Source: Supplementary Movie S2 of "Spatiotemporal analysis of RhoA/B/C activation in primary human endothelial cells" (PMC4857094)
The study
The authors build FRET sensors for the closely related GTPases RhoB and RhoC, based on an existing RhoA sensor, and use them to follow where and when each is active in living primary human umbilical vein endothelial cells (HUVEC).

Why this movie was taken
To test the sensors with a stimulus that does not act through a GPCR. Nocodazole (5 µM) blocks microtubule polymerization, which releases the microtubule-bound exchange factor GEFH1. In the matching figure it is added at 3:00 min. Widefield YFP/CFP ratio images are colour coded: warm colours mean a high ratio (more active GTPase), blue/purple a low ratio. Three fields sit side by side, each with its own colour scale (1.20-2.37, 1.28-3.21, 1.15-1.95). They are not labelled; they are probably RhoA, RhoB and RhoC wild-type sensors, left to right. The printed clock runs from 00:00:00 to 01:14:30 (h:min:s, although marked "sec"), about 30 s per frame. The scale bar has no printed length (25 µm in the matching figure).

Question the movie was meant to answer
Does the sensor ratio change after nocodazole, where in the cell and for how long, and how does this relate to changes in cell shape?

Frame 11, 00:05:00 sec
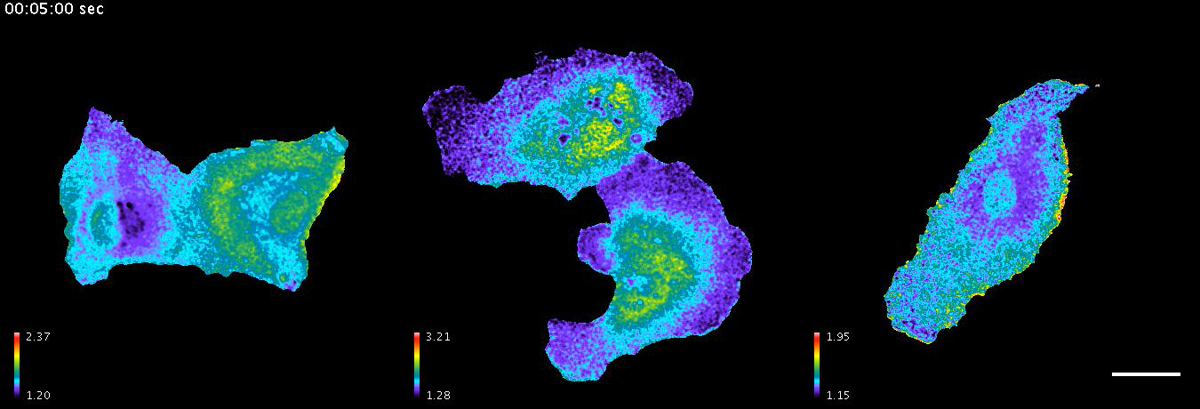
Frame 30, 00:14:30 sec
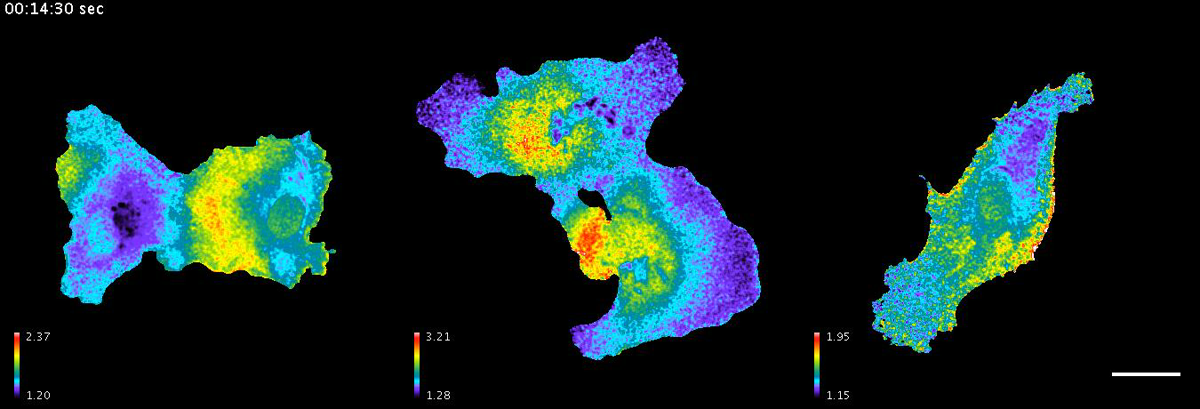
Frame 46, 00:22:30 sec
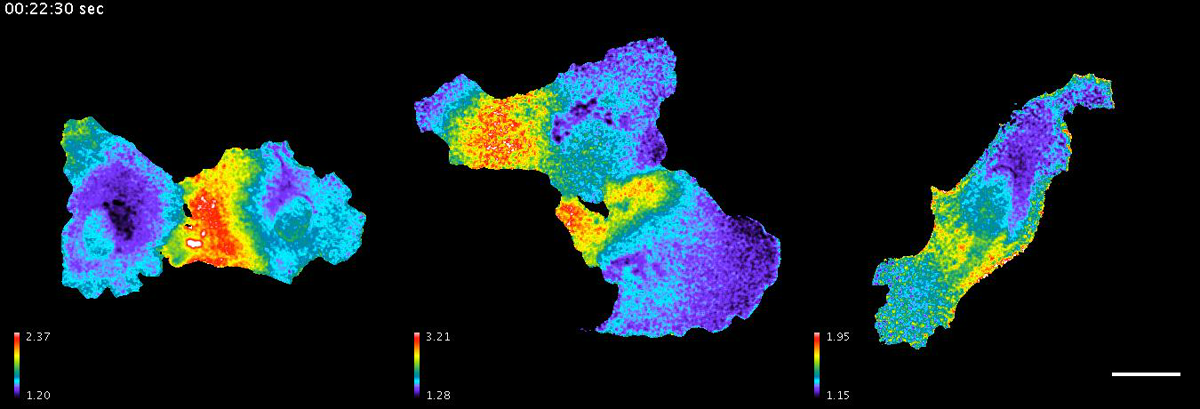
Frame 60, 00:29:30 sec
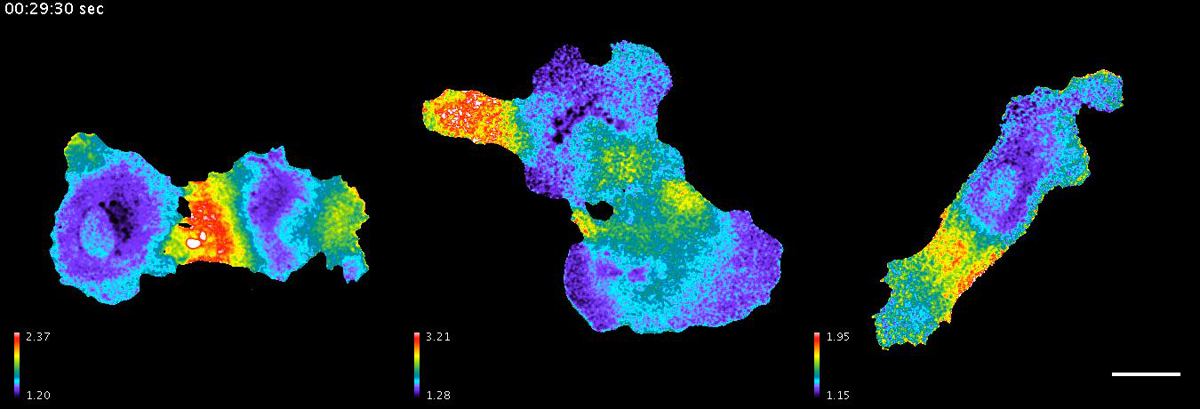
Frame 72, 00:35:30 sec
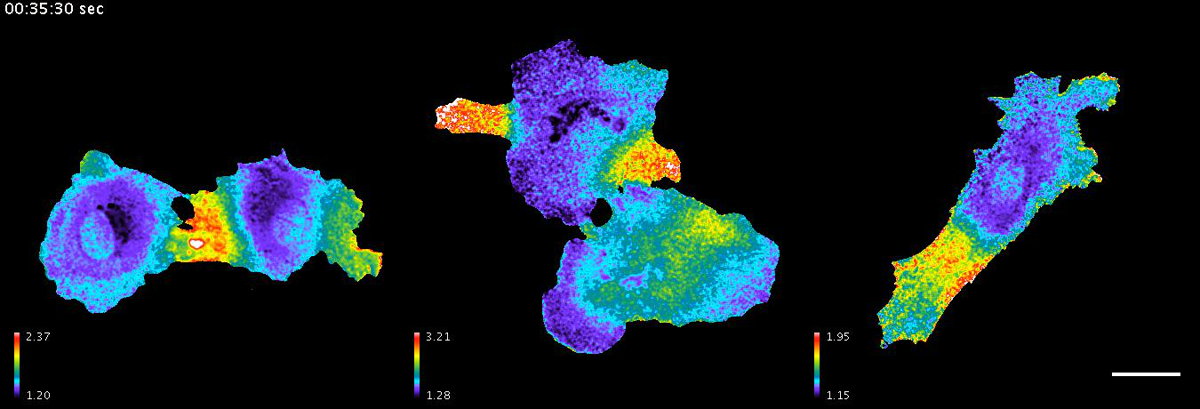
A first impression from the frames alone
RhoB activity alternates between cell centre and margins about twice, like a slow oscillation. Seen: RhoB is high around the cell body at about 5-14 min. It then clears from much of the body and is high at the lobe and neighbour-facing corner at about 17-25 min. Moderate activity refills the centre at about 29-36 min, moves out to the margins at about 40-51 min, and returns to the centre at about 57-66 min before fading. Read as one sequence, the centre is high roughly every 25-30 min, with margin peaks in between. The notes describe each move separately but not the possible recurrence. Inference: a slow excitable or relaxation oscillator, for example Rho-driven contraction with delayed inhibition, that runs after microtubule loss. Known: Rho can be excitable, but the pulses usually described are faster (about a minute). Two cycles in one cell do not establish a period.

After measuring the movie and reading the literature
RhoB activity leaves and revisits the cell centre
After microtubules are removed, high RhoB activity leaves the centre of one blood-vessel cell and returns twice (once in its neighbour), which looks like moving active zones rather than a proven rhythm, and which the source paper already calls "seemingly cyclic".

In a human endothelial cell treated with nocodazole, RhoB-sensor activity appears around the nucleus, moves out, and the centre refills twice. This is seen in 1 of 2 RhoB cells; the touching neighbour shows one refill. Cause and period are untested: there is no vehicle, GEF-H1, ROCK or myosin experiment, and 75 minutes hold only two intervals.

The alternation itself is solid. After converting colours to ratio, the lower cell's centre-minus-edge difference peaks at 9, 34.5 and 65 min and is negative at 22.5 and 47.5 min. A disc at a fixed perinuclear landmark peaks at 12.5, 34.5 and 63.5 min, and moving the hand-drawn contact line barely changes the times. The upper cell peaks at 8.5 and 49 min. Intervals of 22, 29 and 40 min do not define a common clock.

The pattern looks more like moving zones than the centre and margins switching together. The hottest outer sector passes from left, over the flank facing the neighbour, to the right, and the first refill enters from above and reaches the left about five minutes later. But my tests limit this. Above ratio 2.4 the lower cell's zone splits into two successive objects (6-31 and 35-63 min), so I cannot separate continuous travel from fading and re-ignition. In the upper cell, the second margin zone is separate from the first at ratio 2.1 or more, and its refill is nearly simultaneous. The last refill in the lower cell coincides with retraction of its hot lobe. High ratio accompanies retraction in both RhoB cells, without a measurable lead.

It is not shown to be special to RhoB. Neither of two RhoA cells has a second centre rise, but the one RhoC cell has a weak one, similar in size to the upper RhoB cell.

The source paper already reports it. The text says RhoB zones "translocated through the cell body in a seemingly cyclic fashion" and were followed by contraction; Fig. 5b prints this cell with a kymograph of two edge events. The supplement contains no further nocodazole figure. Timing, radial profile and route in one cell are all that is added. Later work with this sensor in HUVEC-derived cells found excitable, interior-to-edge Rho activity before retraction, and nocodazole gives Rho waves in U2OS cells, both on a scale of minutes. A slower variant is plausible but rests on two cells. Thrombin movie S1 lasts 15 minutes and cannot test it.

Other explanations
1. Irregular relocation driven by protrusion and retraction, no slow timer: about 22%. For: high ratio tracks retraction; the last lower-cell return coincides with withdrawal of the hot right lobe; the intervals differ (22, 29 and 40 min). Against: the first refill occurs while the lower cell's area rises to its 36.5 min maximum.
2. True radial or relaxation oscillator with a 25-30 min clock: about 14%. For: two returns, anti-phase r -0.59, two intensity pulses of the hot zone (17 and 49 min), near-simultaneous refill in the upper cell. Against: one-sided first refill in the lower cell, 40 min interval in the neighbour, only two intervals, no return in RhoA.
3. Artefact of display, focus, thickness or cell splitting: about 4%. Against: outline-free discs and shifted contact lines agree and the colour scale is fixed. Focus and thickness cannot be checked, because only the ratio image is available.

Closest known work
Nearest: PMC4857094 (source, opened): this same cell, already "seemingly cyclic". What is left as new is only timing, radial profile and route in one cell.

PMC11378911 (opened in passages): HT-HUVEC with this RhoB-based sensor; activity propagates from interior to edge before retraction, pulsatile and wave-like, called excitable; nocodazole raises Rho activity. Differs: events of about 5 min, edge-based; no 20-40 min centre return in the passages read.

PMC7710677 (opened in passages): nocodazole or cytosolic GEF-H1 gives Rho pulses and waves in U2OS with myosin as slow inhibitor. Differs: cortical TIRF, minute range, different sensor, 30 uM nocodazole.

PMC7380942 (opened in passages): RhoA/Rac1 waves spreading through a migrating cell, cycle about 45 min, compiled from several cells. Differs: no microtubule loss, RhoA probe.

PMC2705188 (opened in passages): nocodazole-driven Rho/ROCK contractions in non-adherent cells. Pletjushkina 2001 (cortical oscillations after microtubule depolymerization) is cited there; not opened.

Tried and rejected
Single unbroken zone touring the cell: withdrawn. It holds at ratio 2.0-2.3 in the lower cell, fails at 2.4 and above, and fails in the upper cell at 2.1 and above.

RhoB-specific return: withdrawn. RhoC re-rise is 6% of scale, close to the upper RhoB cell's 8%.

Activity leads retraction: not supported; lag ranges include zero.

Directional refill as a rule: only 1 of 3 refills is a clear sweep.

Cell-splitting artefact: rejected.

Shared timing of the two RhoB cells: rejected, second centre peaks 34.5 and 49 min.

Thrombin movie as control: too short, and dark early frames are poorly masked.

Period or autocorrelation test: not run; two intervals cannot establish a period.

